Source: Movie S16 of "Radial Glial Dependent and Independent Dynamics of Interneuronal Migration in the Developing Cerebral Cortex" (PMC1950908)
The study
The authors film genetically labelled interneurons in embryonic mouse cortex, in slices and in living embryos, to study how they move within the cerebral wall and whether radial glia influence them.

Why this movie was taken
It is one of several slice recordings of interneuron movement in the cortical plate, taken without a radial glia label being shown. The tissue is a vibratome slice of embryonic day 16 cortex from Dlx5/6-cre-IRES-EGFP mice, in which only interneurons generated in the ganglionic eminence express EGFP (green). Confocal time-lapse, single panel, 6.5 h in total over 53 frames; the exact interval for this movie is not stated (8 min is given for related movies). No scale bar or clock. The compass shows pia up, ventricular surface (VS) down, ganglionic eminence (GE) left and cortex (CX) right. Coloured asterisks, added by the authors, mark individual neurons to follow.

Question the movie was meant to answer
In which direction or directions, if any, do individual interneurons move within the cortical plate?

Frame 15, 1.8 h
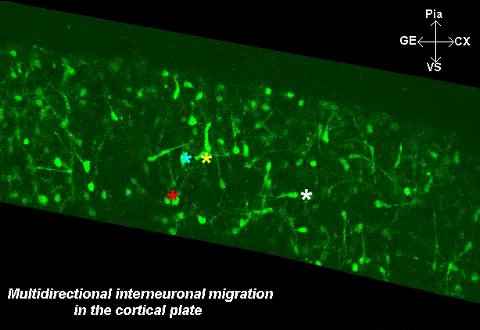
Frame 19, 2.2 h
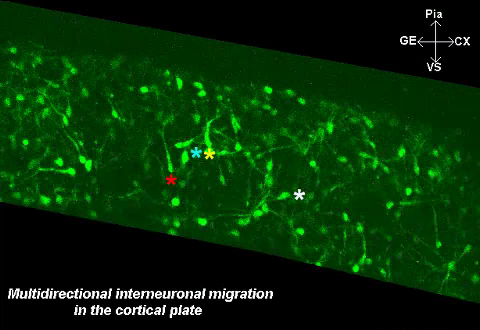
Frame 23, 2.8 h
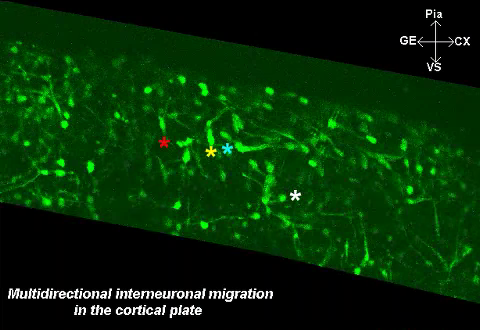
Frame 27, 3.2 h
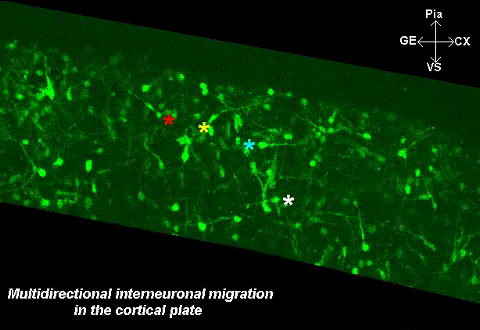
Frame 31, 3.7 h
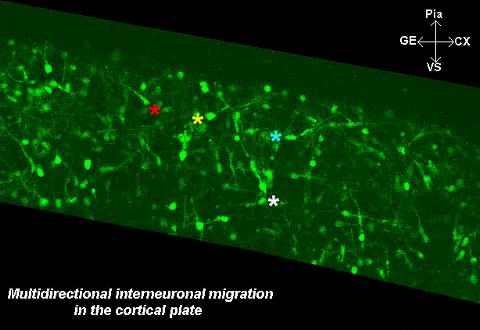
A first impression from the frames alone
A round interneuron that looked settled for about 3-4 h appears to resume migration. Seen: at 1.4-1.6 h the GE-ward cell of a side-by-side pair has a pia-directed process. By about 2.2 h a round cell sits there with no clear lead of its own. It stays nearly fixed until about 5.9 h while a neighbour arrives, rests against it and leaves. From 5.9 to 6.5 h a tapered soma leaves this spot and climbs toward the pia and GE, along the route the neighbour just used, and it moves clearly farther than the yellow-marked cell drifts. The notes treat this cell only as a stationary reference. Inference: if it is one cell, it was polarized, then round and still for hours, then motile again. Some round 'settled' cells in the plate would then be long-paused migrants, and the neighbour's passage might have triggered the restart.

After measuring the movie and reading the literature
A paused young neuron probably starts climbing again
One compact labelled interneuron in a mouse brain slice held one image position for a little over two hours and then probably moved on towards the brain surface, but crowding leaves its identity open, the pause was shorter than first claimed, and nothing tests whether a passing neighbour set it off.

The limits come first. This is one cell, in one of four cortical-plate movies. The tests that would settle it (the z-stack, single-cell labelling, a contact control) cannot be run here, and a search for similar restarts found no excess: one hit forwards against four with S16 played backwards, and no convincing repeat in S15, S17 or S18.

What is seen. Interneurons move in jumps separated by rests. At 1.2-1.5 h the GE-ward member of a pair carries a pia-directed process. Tracking links its soma to a compact body and then to a late climber without a gap. The first reader's 3-4 h of stillness is too long: the cell crept pia-ward until f25 and stepped 5 px between f26 and f28. It held position only from f28 to about f46-47, some 2.3 h, and then in the image rather than in the tissue, because neighbours drifted about (-6,-11) px during f34-46 while it hardly moved. Another round body, at (312,163), resists drift for the whole movie, so image-fixed spots need care.

The climb is more than drift. The soma moves (-8.8,-18.3) px from f47 to f53, and about 11 px remain after local drift is removed, roughly one soma length. A bulge grows pia-ward, the bright mass shifts into it and a tail remains. The resting place empties at the same time, from 136 at f46 to 1 at f53, while the other round body stays bright.

What is inferred. One cell resumed migration after a rest: about 0.55. Against it, the blue-marked neuron and its asterisk cover the spot at f22-26 just when the cell shrinks; at f46-50 a dim cell merges with it and the area triples; and a weak remnant stays near (234,135).

What is untested. The cause. Of two neighbours that crossed the spot, one was followed by a climb and the other by a small step and renewed rest. An unlabelled radial glial contact could explain the rest equally well.

What is known. The paper does not mention this cell, but reports interneurons that pause at radial glia and 'eventually migrate through or turn back', and its Fig 2C shows a compact cell waiting for hours before ascending. Later work treats pausing as a regulated part of interneuron migration. What remains new is a single uncertain cortical-plate example.

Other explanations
1. Identity swap at f46-50: the dim body at (229,141), or a soma from another depth, merges and climbs while the round body leaves the focal plane. For: area rises from 21 to 65 px in four frames; a weak remnant stays. Against: the dim flanking cell can be followed beside the climber to f53; the remnant lies on another cell's process; the spot empties in step with the climber. About 0.3.
2. Identity swap at f22-28: the round body is not the polarised cell of f12. For: masking by the blue cell, a further process-bearing cell converging from (224,134), drop in area, 5-px step. Against: no linked step above 5 px. About 0.3; it can be true together with 1.
3. Spot not tissue-borne (debris, dead or stuck cell). For: another round spot at (312,163) resists drift for all 53 frames (x within about 1 px, y about 3 px), as the target does. Against: the target appears where a cell just was and empties as the climber leaves, while the other spot stays bright. About 0.08.
4. Drift explains the late movement: not supported, 11-18 px remain.
5. Neighbour contact triggered the restart: untested, 1 event. Of 2 neighbours that crossed the spot, 1 was followed by a climb; the blue-marked cell (f16-26) was followed by a 5-px step and then rest. About 0.04.
6. Rest caused by an unlabelled radial glial contact, as the paper describes: compatible, untestable in this movie.

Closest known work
Nearest: PMC1950908 itself (opened). Same mouse line and age; pause then renewed migration, Fig 2C closest. What is left as new: one unmarked cell in the cortical plate, with no glia shown. PMC5847171, Silva 2018 (opened in part): interneurons cycle between pauses and nuclear jumps, with pause duration set by CCP1; no hours-long round cortical-plate rest or neighbour trigger in the passages read. PMC3236753, Inada 2011 (opened in part): saltatory movement in vivo, 40.8% of marginal-zone interneurons moved under 5 um in 1 h; no restart of a named stationary cell in the passages read. PMC11412908, PAK3 (opened in part): nuclear resting phases measured in MGE cells. The searches returned no paper on an interneuron's contact restarting a paused one; a negative title-and-abstract search is weak evidence.

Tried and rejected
Global phase correlation gave a smaller drift than neighbour tracks, so local neighbours were preferred. The track list in a check included title-text peaks with zero motion; its zero median for f28-46 was discarded and redone with a mask in a check. Drift as the whole cause: not supported. Summed intensity as an identity test: inconclusive, because the core saturates and bodies merge. Remnant test: the resting place empties, but a weak remnant above local background remains, so it favours one cell without proving it. Search for more restarts: no excess over time-reversed data, 1 forward against 4 backward in S16. The departing neighbour retreating to become the climber: unlikely, since bulge and neighbour coexist at f45-46, but the neighbour's apparent 22-px jump to (227,103) at f47 is itself an uncertain link.

